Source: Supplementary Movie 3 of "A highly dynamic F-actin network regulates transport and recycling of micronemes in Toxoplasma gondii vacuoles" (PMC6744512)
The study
The authors use super-resolution and live imaging to follow micronemes (secretory organelles) and parasite F-actin while Toxoplasma tachyzoites replicate inside a parasitophorous vacuole in human fibroblasts.

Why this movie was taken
It is part of the live imaging of micronemal vesicles together with actin. Three live structured illumination (SIM) movies are shown side by side, each of a vacuole at the four-parasite stage; no drug treatment is stated. Green: MIC2, a microneme protein (MIC2-Halo). Orange: F-actin, seen with an actin-binding chromobody (probably the Emerald fusion). White arrows mark an actin filament (left), the residual body (centre) and a cytoplasmic F-actin network (right). The left and centre panels are black by the last frame, so the clips differ in length. Playback is 12 frames per second; the real frame interval is not stated, and the printed clock reads 00.00000 in both the first and last frames, so it may not be usable. Scale bars 5 µm.

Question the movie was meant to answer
How do the MIC2 and F-actin signals behave over time, and what is their spatial relation, if any, in each vacuole?

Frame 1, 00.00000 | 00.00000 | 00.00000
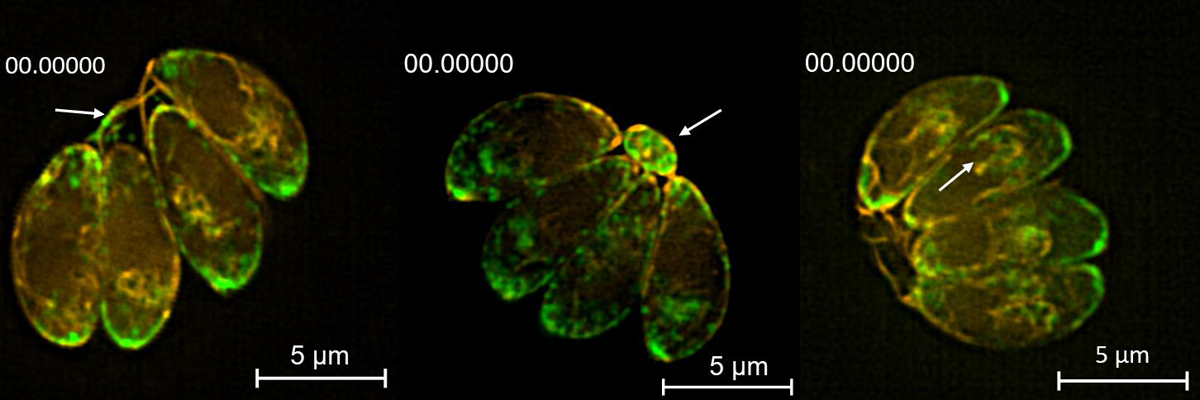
Each vacuole holds four Toxoplasma tachyzoites, which divide by building daughters inside a mother. Sister parasites often stay joined at their basal ends through a residual body, the remnant of the mother cell, and an F-actin network. Micronemes normally gather at the apical end, where they later release adhesins such as MIC2 for gliding and invasion. The experiment asks whether MIC2 vesicles outside that apical store move along F-actin, within a parasite or between sisters.

The parasites are polarised in a rosette, with MIC2 concentrated as caps or patches at most of the outward-facing apical ends, while their basal ends converge. MIC2 is not confined to the apex: spots also lie along the sides and near the basal ends. In the left vacuole, F-actin filaments bridge the basal ends, and MIC2 spots lie on or beside the marked one. In the centre, the residual body contains MIC2 as well as actin, so it holds microneme protein, either left from the mother or in transit. On the right, F-actin forms a looped cytoplasmic network; similar loops in the left vacuole have MIC2 spots beside them, probably near the Golgi. The diffuse chromobody signal is probably unbound probe. This proximity suggests a track but cannot yet show transport.

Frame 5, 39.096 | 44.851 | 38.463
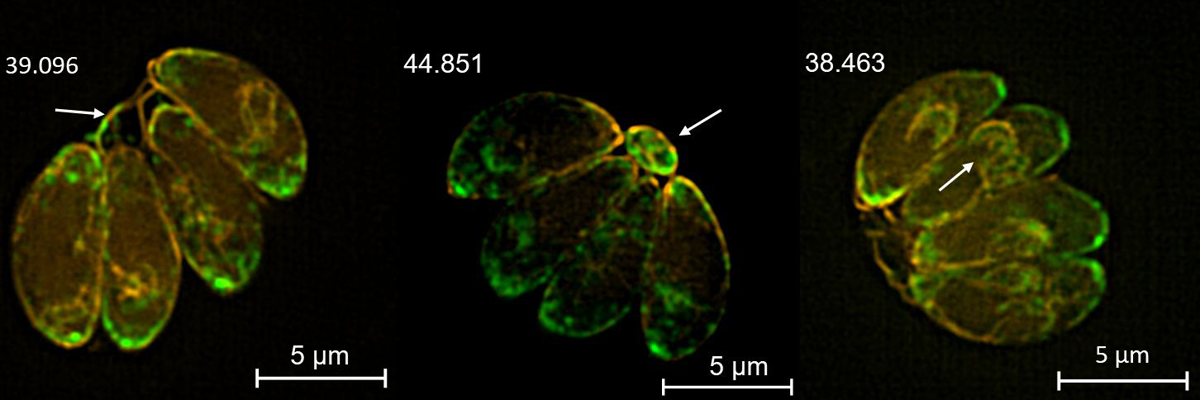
Each parasite is remodelling its internal F-actin quickly while the actin links to its sisters hold. The clock now runs, probably in seconds, with about 10 between images. In the left vacuole, one cytoplasmic mesh condenses into a bright focus with radiating filaments and then opens again, while a neighbour's ring becomes a branched cluster. A long filament also appears, running from the basal end toward the mesh. On the right, the tangles become broad arcs. This turnover fits actin being nucleated and disassembled at a cytoplasmic centre; other work places formin 2 at the Golgi, near the apicoplast [PMC6372287]. Movement through the focal plane could contribute.

The basal bridges persist, probably because they are bundled or stabilised. On the marked filament the MIC2 streak breaks into patches, with faint spots briefly visible farther along toward the other pair of parasites. The residual body reorganises most: by about 34 seconds a core roughly 0.6 µm wide, poor in both MIC2 and actin, opens inside it, rimmed by actin with MIC2 concentrated toward the outer edge. It could be a small membrane compartment, or a level of the body that has moved into focus. The apical MIC2 caps barely change, as expected of a store. Directed transport remains unproven.

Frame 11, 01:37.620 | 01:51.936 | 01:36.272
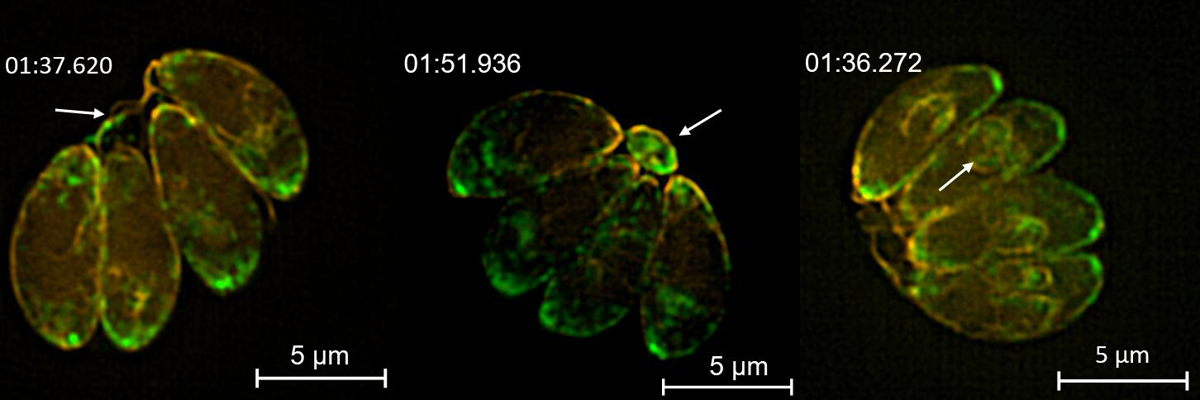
The actin centre in each parasite keeps rebuilding in roughly the same place, so its position outlasts its filaments. In the right vacuole, one loop loses definition, sends a strand along the cell side, breaks up and re-forms as an arc within about a minute. MIC2 recurs inside or beside these loops, as expected if actin assembles around a Golgi or post-Golgi region that handles new microneme protein; no organelle marker confirms this. In the left vacuole, one ring opens into scattered strands.

The left basal network rewires: the marked filament splits into two strands along part of its length, and the link to one sister fades. One MIC2 spot on it can be followed, moving over about 50 seconds from roughly 0.9 to 0.5 µm from a fixed MIC2 patch near the filament's foot. That is slow, irregular movement along the connection, or the filament carrying its cargo as it flexes. The residual body keeps its MIC2 around the open core. In one right-hand parasite the basal MIC2 crescent shrinks while its apical cap stays bright, which argues against simple bleaching. Release toward the basal network or a focus shift could explain it, but no spot can be traced out of the cell.

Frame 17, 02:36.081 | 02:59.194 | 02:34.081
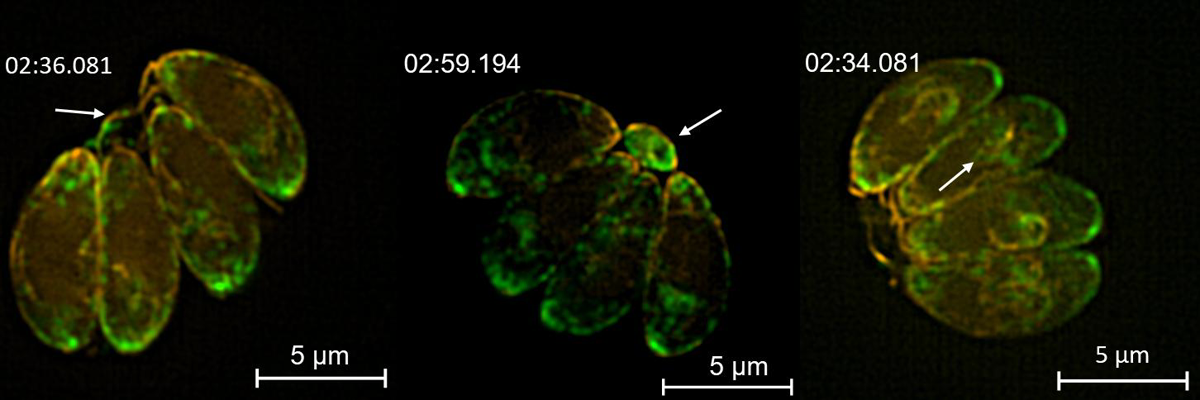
Sister parasites remodel their actin centres independently, even though they share a vacuole and stay linked. Over about a minute in the right vacuole, the marked parasite's round loop loosens into a patchy mesh and ends as a short, bright streak. Its lower neighbour starts with a ring around a MIC2 focus, scrambles it at about 02:15 and restores a clear ring within 10 to 20 seconds. The uppermost parasite's loop tangles and re-forms as an arc, and the lowest one's becomes diffuse. This lack of synchrony suggests that each cell controls its own nucleation and disassembly, although tilting of a loop through focus could mimic some of it. MIC2 outlasts particular actin shapes there, so it probably sits in a post-Golgi compartment that actin repeatedly surrounds.

In the left vacuole, the MIC2 spot on the marked filament reverses and moves outward, toward the other pair of parasites, from about 0.5 to 0.9 µm from the fixed patch in roughly a minute. Its steps are uneven, as expected of intermittent movement or tethering to a flexing filament. Actin near the filament's foot begins to dim. In the residual body, MIC2 rearranges around the core without emptying. Neither spot nor pool is seen entering a sister.

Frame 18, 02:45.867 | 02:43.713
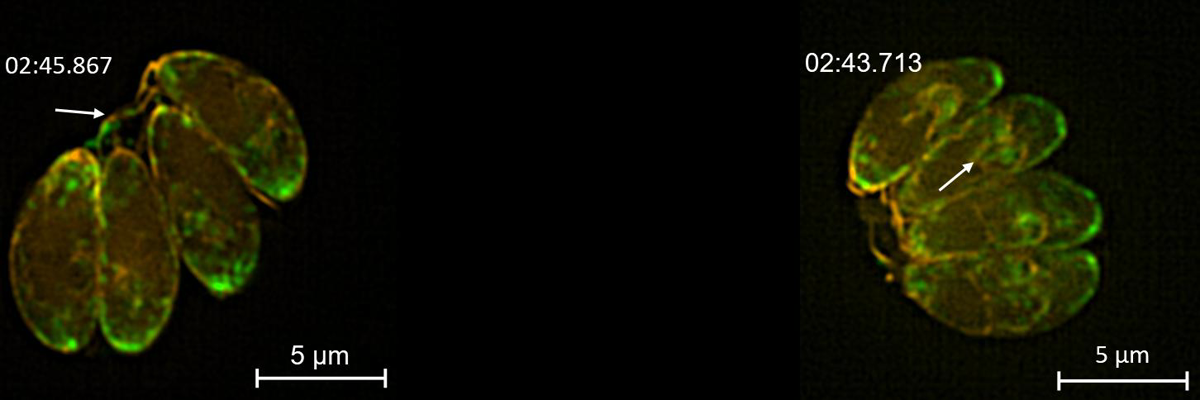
Within a single 10-second step, the parasites reshape their internal actin again while the links between sisters keep their layout, so the two actin populations turn over at different rates. In the right vacuole, the ring in the marked parasite's neighbour loses its clear outline, yet the MIC2 focus it surrounded remains. The marked parasite's short streak gives way to a looser loop with MIC2 beside it, and the uppermost parasite's arc becomes a thicker, hooked tangle. A ring can therefore open without dispersing its MIC2, which supports actin assembling around an existing compartment, probably post-Golgi, rather than holding it together. Filaments tilting through focus could still account for part of the change.

In the left vacuole, the MIC2 spot takes another outward step of about 0.2 µm along the marked filament and stretches along it, while the larger MIC2 patch near the foot stays fixed. One connection therefore holds an anchored pool and a mobile spot. Faster vesicles would be missed: in other work, actin-dependent Rab6 vesicles run at about 0.9 µm per second [PMC7880465], far enough to cross this network between images. The centre clip has ended, so the residual body's MIC2 was last seen still in place.

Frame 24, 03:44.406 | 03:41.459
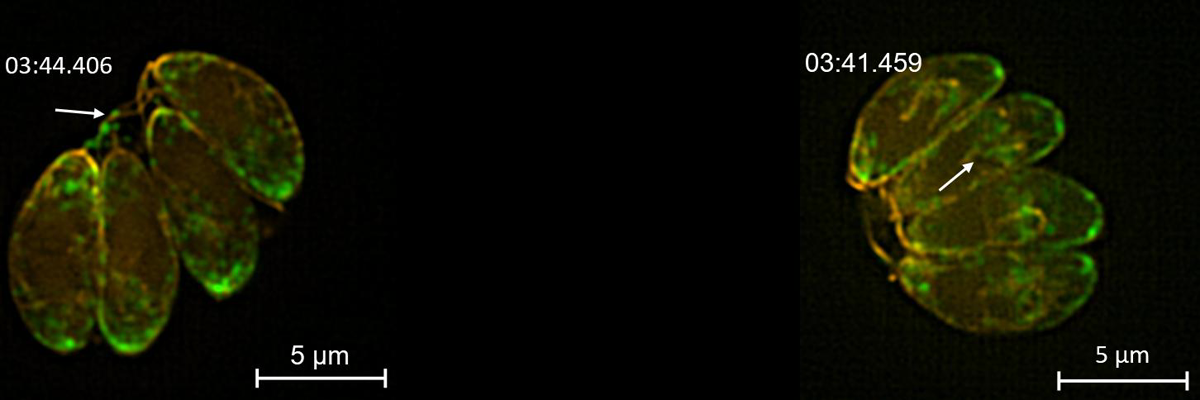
Actin near the foot of the marked left filament is now largely lost while MIC2 stays there, so this link is not a permanently stable one. By about 03:15 actin in that stretch has fallen to about a third of its starting brightness, whereas the bridge at the junction with the other pair keeps about two thirds. MIC2 at the same place remains sharp and hardly changes, which argues against simple bleaching or defocus, though the filament could lie at a slightly different depth. The MIC2 spot reverses again, returning from 1.1 to 0.7 µm from the fixed patch: back-and-forth movement without net transfer.

Inside the right-hand parasites, actin keeps rebuilding at the same sites. The uppermost parasite's tangle disperses, re-forms as a long loop edged with MIC2, brightens into a basal-side focus and becomes a hooked filament. The marked parasite forms a brief oval loop. Its lower neighbour's ring closes again within about 20 seconds, and by 03:03 a separate MIC2 spot stands about 1.1 µm apical to the cluster. An actin spur from the ring points toward it at 03:22, and the spot touches the ring's apical edge at 03:41. It may be a carrier released from a post-Golgi compartment, but its departure was not seen.

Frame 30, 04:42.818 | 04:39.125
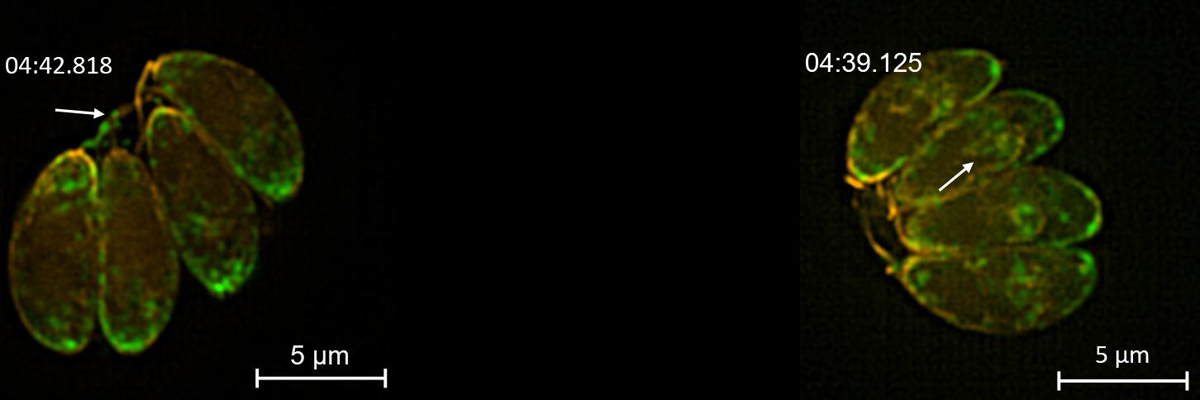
A small MIC2 spot now appears outside the basal end of the lowest right-hand parasite, the clearest sign so far of MIC2 passing into the space between sisters. At about 03:51 it lies between that basal end and an actin bead hanging near the connecting strand. Around 04:20 spot and bead shift together by about 0.3 µm toward the strand, and they stay there to the end of this interval. Export with actin would explain this, but a structure moving into focus at the cell's edge would look similar, and the spot does not reach a sister.

Actin centres are still cycling. The uppermost parasite's hooked filament breaks into a small focus and a strand along the cell side, rebuilds as a broad hook lined by MIC2, then scatters. The neighbour's ring opens, with a brief transverse filament on its basal side, then closes around the MIC2 cluster and holds for at least 20 seconds. Its separate apical MIC2 spot persists without advancing steadily toward the apex. The marked parasite ends with a loop enclosing MIC2.

On the left, the once-mobile MIC2 spot now stays about 0.7 µm from the fixed patch, while actin near the filament's foot remains weak. The other bridges hold.

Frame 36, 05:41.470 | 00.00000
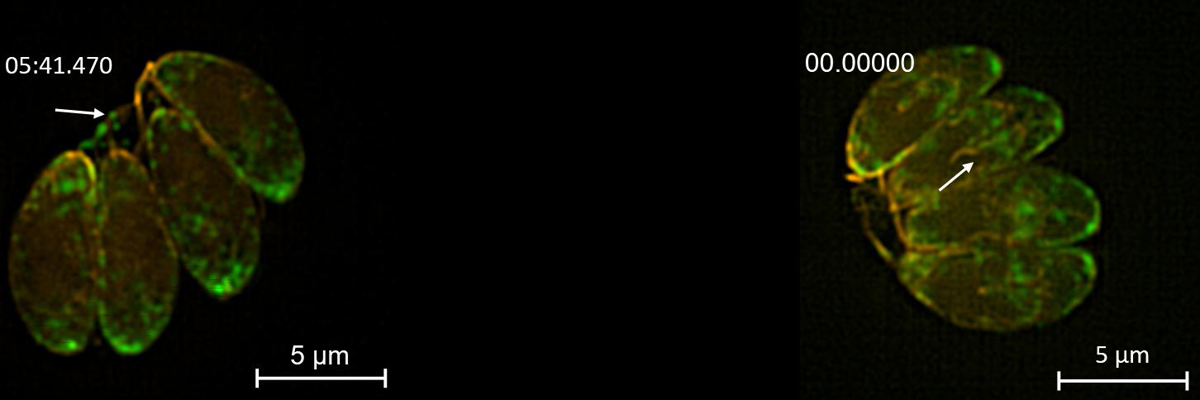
The parasites now show straighter actin filaments reaching away from their actin centres. On the right, the marked parasite's loop opens, and for one image a long filament runs along its side from near the basal end toward the apical half. A short curved filament then forms near the centre and lasts through the final three images. The lowest parasite holds a bent filament for about three images before it fades. Such filaments could connect the Golgi region with the base or apex, but no MIC2 spot can be followed along them. The uppermost parasite regrows a compact rod at its earlier focus, loses it, and then shows a fainter focus there, supporting a recurring nucleation site. Its neighbour two cells down loosens its ring again, yet the MIC2 cluster and the separate apical spot stay.

The MIC2 spot outside the lowest parasite disappears after the first image of this interval and the actin bead about 40 seconds later. By the end, MIC2 on the adjoining strand looks stronger, but arrival of that spot was not seen. On the left, MIC2 holds its position along the marked connection although actin near its foot stays faint, so the remaining MIC2 does not need a bright filament beside it. The right clock has reset to zero, but its images keep changing, so timing there is inferred.

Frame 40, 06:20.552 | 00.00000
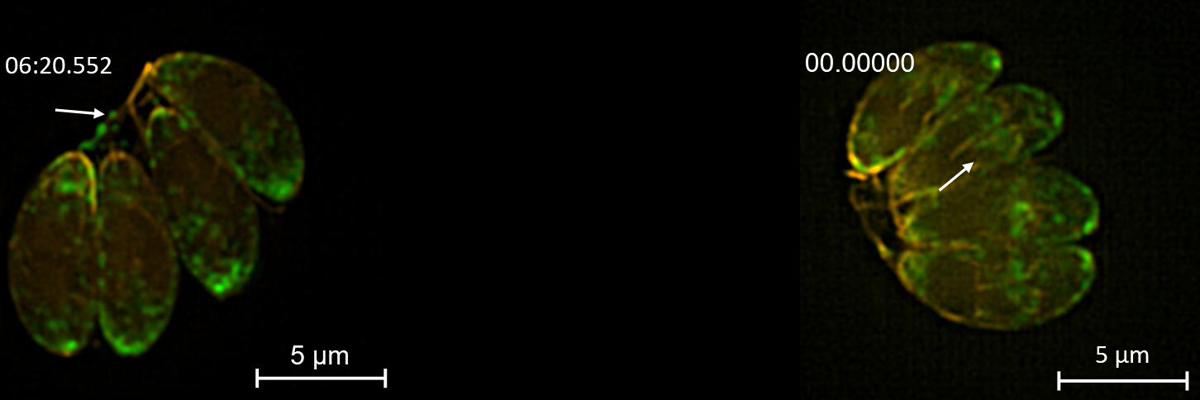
The parasites keep rebuilding actin at fixed sites, and the marked cell on the right now runs through several forms in about 40 seconds, assuming the same 10-second interval. Its curved filament gives way to two arms of an open loop, then a small bright focus, then a compact hook, and finally a short straight filament slanting toward the apex. All pass through nearly the same spot, just basal to the MIC2-rich region, which fits repeated assembly from a local nucleation centre, though a bundle turning through focus could produce some of these forms. The uppermost parasite likewise goes from a focus to a loop edged with MIC2, then to short rods. The marked cell's neighbour keeps its MIC2 cluster throughout, while the actin around it stays faint and irregular.

The right-hand links flex but hold, and a MIC2 patch now sits steadily on the strand reaching the lowest parasite. In the left vacuole the marked filament has nearly vanished: actin near its foot is down to about a fifth of its starting brightness and farther out to about a third, while the neighbouring junction bridge keeps about 70%. MIC2 there keeps about three quarters of its signal and stays in place. It is probably held by something besides a continuous filament, such as a membrane connection.

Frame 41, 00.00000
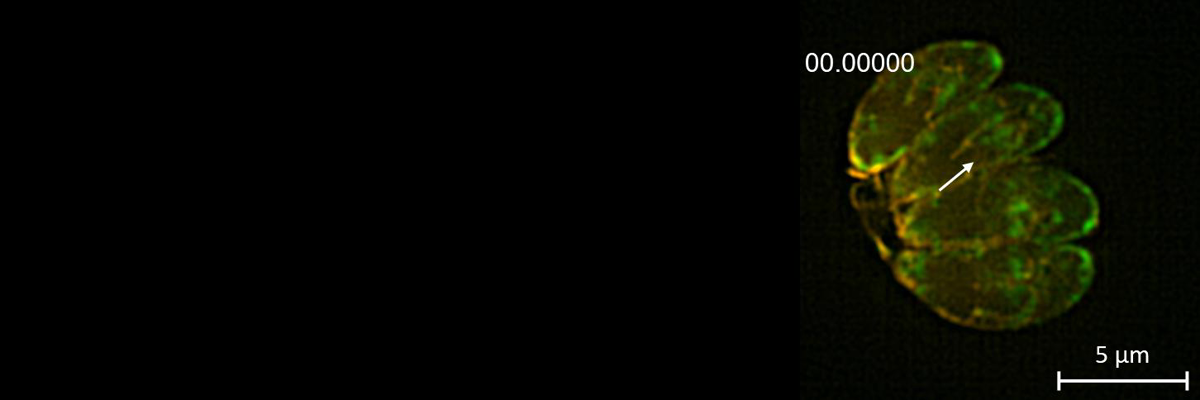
The parasites on the right keep their short-lived actin centres and their longer-lasting basal links. The marked cell's short slanting filament is still there, just basal to its MIC2-rich region, so it has lasted at least one 10-second step. In the uppermost parasite, the short rods give way to a more irregular strand with MIC2 along it. The marked cell's lower neighbour keeps its MIC2 cluster with little organised actin around it, again suggesting that the compartment, probably post-Golgi, does not need a complete actin ring to stay in place.

The basal loop and the strand to the lowest parasite also persist, and the apical MIC2 caps remain. The left clip has ended, with MIC2 last seen as separate spots along a marked connection that had lost most of its visible actin. Together the clips show MIC2 recurring next to a fast cytoplasmic actin population and a slower one between sisters, which itself rewires over minutes. MIC2 in the connections can be anchored, or move back and forth over about half a micrometre; delivery from one sister to another has not been seen.

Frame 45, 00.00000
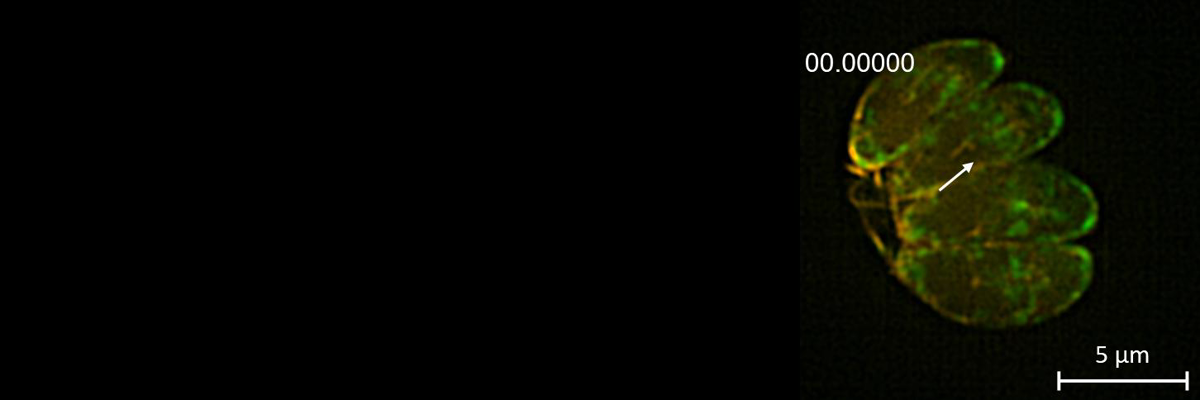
The parasites keep switching actin between foci and short filaments at fixed sites, now most clearly in the lowest cell. There, a faint focus just basal to the MIC2-rich region is followed by a short transverse filament and then by a compact focus that lasts through the last two images. This makes it likely that each of the four cells has its own local nucleation site, although a filament turning end-on would also look like a focus. The marked cell's slanting filament fades and shortens, then returns with a hooked apical end, so its persistence probably reflects repeated rebuilding. Its lower neighbour forms a short filament along its side while keeping its MIC2 cluster; the small separate MIC2 spot apical to that cluster loses definition in the last images, without having visibly joined the apical store.

The basal loop and the strand to the lowest parasite hold, the strand still carrying its MIC2 patch, and the uppermost cell keeps its basal MIC2 crescent against actin. That fits retention, with no visible transfer to a sister.

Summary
Each vacuole holds four polarised tachyzoites, with MIC2 concentrated at their apical ends and F-actin joining their basal ends. Two actin populations behave differently. Inside the parasites, loops, foci and short filaments form and disappear within about 10–40 seconds but recur near the same sites. On the right, the marked parasite's neighbour opens its ring at about 02:43, closes it within some 20 seconds, and opens and closes it again, yet its MIC2 cluster remains. Between parasites, links last minutes but rewire. On the left, actin near the foot of the marked filament falls to about a third by 03:15 and a fifth by 06:20, while the junction bridge keeps about 70% and MIC2 beside the lost actin mostly stays. One MIC2 spot slides back and forth along this connection over about 0.6 µm between 00:49 and 03:44, then stops. In the residual body a core poor in both signals opens by about 34 seconds, and the surrounding MIC2 rearranges without emptying. The right-hand links hold to the end, after that clock reset. Apical caps remain throughout. In other work, cytosolic actin recovers from bleaching in about 20 seconds and the connecting network in more than 60 [PMC5375643]; formin 2 lies at the Golgi and formin 3 at the basal pole and residual body [PMC6372287]. The movie does not test these.

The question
The movie answers the question partly. MIC2 lies on or beside actin in three places: the connecting filament (left, from the start), the residual body (centre, 00:00 to 02:59) and the cytoplasmic loops (right, clearest at 02:34). The association is incomplete, since MIC2 clusters outlast the actin around them in the cytoplasm and in the marked connection. Some MIC2 is mobile: the left spot moves both ways along the filament, and on the right a MIC2 spot appears outside the lowest parasite's basal end at 03:51 beside an actin bead, shifts about 0.3 µm with it and is then lost. No spot is seen entering a sister, so net transfer is not shown. Fast runs would be missed, because vesicles moving at about 0.9 µm per second, as reported for Rab6 [PMC7880465], would cross the network between images 10 seconds apart. Without actin disruption, dependence on actin is also untested.

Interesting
First, each right-hand parasite rebuilds actin near one site, out of step with its sisters. This could reflect a local nucleation centre near the Golgi under separate control in each cell. I am fairly confident of the recurrence, less of the cause. Fast volumetric imaging with Golgi and formin 2 markers, plus formin 2 depletion, would test it.

Second, MIC2 stays in the left connection after most visible actin there has gone. It may sit inside a membrane connection that holds it without a continuous filament. Because MIC2 stays sharp and another bridge stays bright, I am fairly confident that actin is locally reduced, less that it is gone, since the filament may lie slightly out of focus. A membrane marker, photoactivated MIC2 and cytochalasin D would separate retention from exchange.

Third, a separate MIC2 spot stands apical to one right-hand cell's MIC2 cluster from 03:03, with an actin spur from the ring briefly pointing at it. It could be a carrier waiting between the post-Golgi region and the apical store, but it hovers there almost to the end and never visibly arrives. I am confident of the spot, not of its origin. Imaging every second with a Golgi marker and pulse-labelled MIC2 would show whether it is new or recycled protein.

